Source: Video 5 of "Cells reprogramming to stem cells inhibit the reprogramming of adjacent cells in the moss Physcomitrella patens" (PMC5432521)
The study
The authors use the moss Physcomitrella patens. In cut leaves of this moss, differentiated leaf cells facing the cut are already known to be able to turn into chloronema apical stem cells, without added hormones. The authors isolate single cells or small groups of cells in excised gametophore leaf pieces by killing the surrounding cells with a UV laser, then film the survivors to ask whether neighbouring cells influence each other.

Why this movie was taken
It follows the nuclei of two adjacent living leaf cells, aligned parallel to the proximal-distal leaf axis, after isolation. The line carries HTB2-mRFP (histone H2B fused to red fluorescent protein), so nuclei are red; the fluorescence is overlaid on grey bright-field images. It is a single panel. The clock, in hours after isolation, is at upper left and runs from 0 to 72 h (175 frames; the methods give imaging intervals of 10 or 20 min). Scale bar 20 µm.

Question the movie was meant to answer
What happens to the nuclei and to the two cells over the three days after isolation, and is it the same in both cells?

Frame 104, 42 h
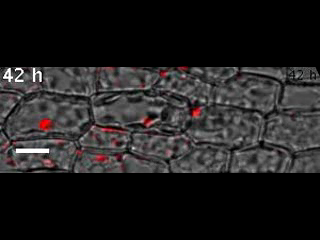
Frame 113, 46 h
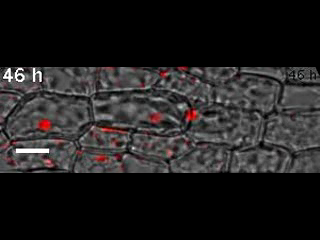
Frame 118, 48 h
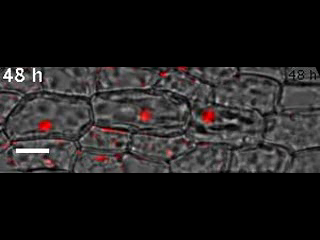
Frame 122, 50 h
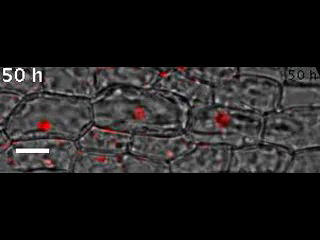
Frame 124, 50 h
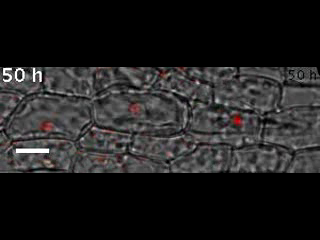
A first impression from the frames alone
Second round of mitosis follows the first by only about 9-10 h, much faster than a typical chloronema cycle. Frames: the first mitosis is at 41-42 h. The filament nucleus shows a compact figure at about 50 h and two sets at 51 h; the inner nucleus has divided by 52 h. Established knowledge: protonemal cell cycles in this moss usually take most of a day or longer. Inference: after a lag of about 41 h, the first new stem cell and its sister run an unusually short cycle. G1 may be skipped, or DNA or cell-cycle components may have been stockpiled while the nucleus sat enlarged from 27 to 40 h. No further mitosis is seen in the nuclei still in view for the next 20 h, so the fast cycle looks like a one-off burst.

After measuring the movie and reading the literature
Fast second moss cell division is normal speed
In one filmed moss leaf cell that turned into a stem cell, both daughters divided again about 10 hours after the first division, which looks fast but is close to the speed the same paper shows for ordinary moss filament tip cells.

First, what could not be tested: no cycle-phase marker, no usable DNA measure, and only one dividing cell in this line. Repetition was tested and came out against: 0 of 3 informative movies show an interval this short.

The first reader saw the events correctly. The longer isolated leaf cell goes through mitosis at frame 101-102, clock 41 h. The filament daughter forms a compact figure at frame 124 and two sets at 125; the leaf-derived daughter does so at 127 and 128 and then lays down an oblique wall. The gaps are 23 and 26 frames, 9.5 h and 10.8 h on an even clock.

A display quirk supports the timing. The red signal of the undividing neighbour falls below 0.4 of its local level in just four frames: 101, 124, 127 and 173. Three are the metaphases, probably because each frame was scaled to its brightest object. Red debris dips with it at 101 and 124 but hardly at 127 and 173, when little debris remains, so this reading is not proven. The fourth dip, at 71 h, has no metaphase in view; a later mitosis outside the crop is possible. The 'one-off burst' is therefore untested.

The interpretation fails on its baseline. A general figure is about 24 h for chloronema and 8 h for caulonema. But Supplementary Fig. 2a of the source plots normal chloronema apical interphases ending at about 5.7 to 9.7 h, five lines. The filament daughter fits that range. The inner daughter, at 10.8 h, is slower than all five, and is not an established tip cell. Neither is unusually fast, so no skipped G1, stored components or surplus DNA is required, though none is excluded. The paper also states that mature leaf cells arrest in late S phase and resume DNA synthesis before division.

Against my reading, this cell is quick among reprogrammed isolates. In Video 2 the tip nucleus divides again after about 17.8 h and the inner one not by 72 h; Videos 6 and 7 show no second division in 9.9 h and 13 h. Video 6 is barely long enough, and these are different reporter lines.

What is left as new is one second interval per daughter in one cell, with the leaf-derived sister following 1.2 h behind and making a second outgrowth. The paper's dividing traces stop at the first cytokinesis, but Fig. 4b shows the later nuclei. Verdict: real observation, probably ordinary timing, low interest.

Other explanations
(1) Accelerated cycle after reprogramming (G1 skipped, stockpiled components or extra DNA): for, the 24 h figure and the slower Videos 2, 6 and 7; against, 5 of 5 plotted normal interphases are about as short or shorter. Whether G1 is short is untested. About 8%. (2) Caulonema-like rapid cycle (8 h): for, tip about 9 µm/h and a similar interval; against, the paper calls the products chloronema, and three days on ammonium medium is early for caulonema (inference). About 9%. (3) Clock or focus artefact, or 41-42 h event not a mitosis: against, separated chromosome sets, a new filament nucleus, display dips at all three mitoses, even clock; for, frame spacing does not match the stated 10 or 20 min. About 3%.

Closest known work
Nearest: PMC5432521 (source, opened): normal chloronema apical interphases of about 5.7-9.7 h in the same reporter and lab; second interval in reprogrammed cells not stated in the passages read. What is left as new is one measured second interval per daughter in one cell. PMC5290140 (opened, passages only): same lab, filmed successive divisions after leaf-cell reprogramming and measured protonemal cycle durations in a supplementary figure that I did not see. PMC9807217 (opened): chloronema divide every 24 h, caulonema every 8 h; supports the first reader's premise in general. PMC4049778 (opened): dark-grown caulonema about 2.2 divisions per day, about 11 h. PMC10017697 (opened): chloronema arrest at G2-M, caulonema at G1-S; no intervals seen.

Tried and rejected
Integrated H2B-mRFP as a DNA measure: rejected, because the display is rescaled per frame, partly saturated, and daughters move out of focus. Automatic tip-front threshold: too noisy, so the front was read from kymographs. Repeated frames: none, clock even, but the 24.8 min spacing does not match the stated 10 or 20 min, so dropped frames cannot be ruled out.

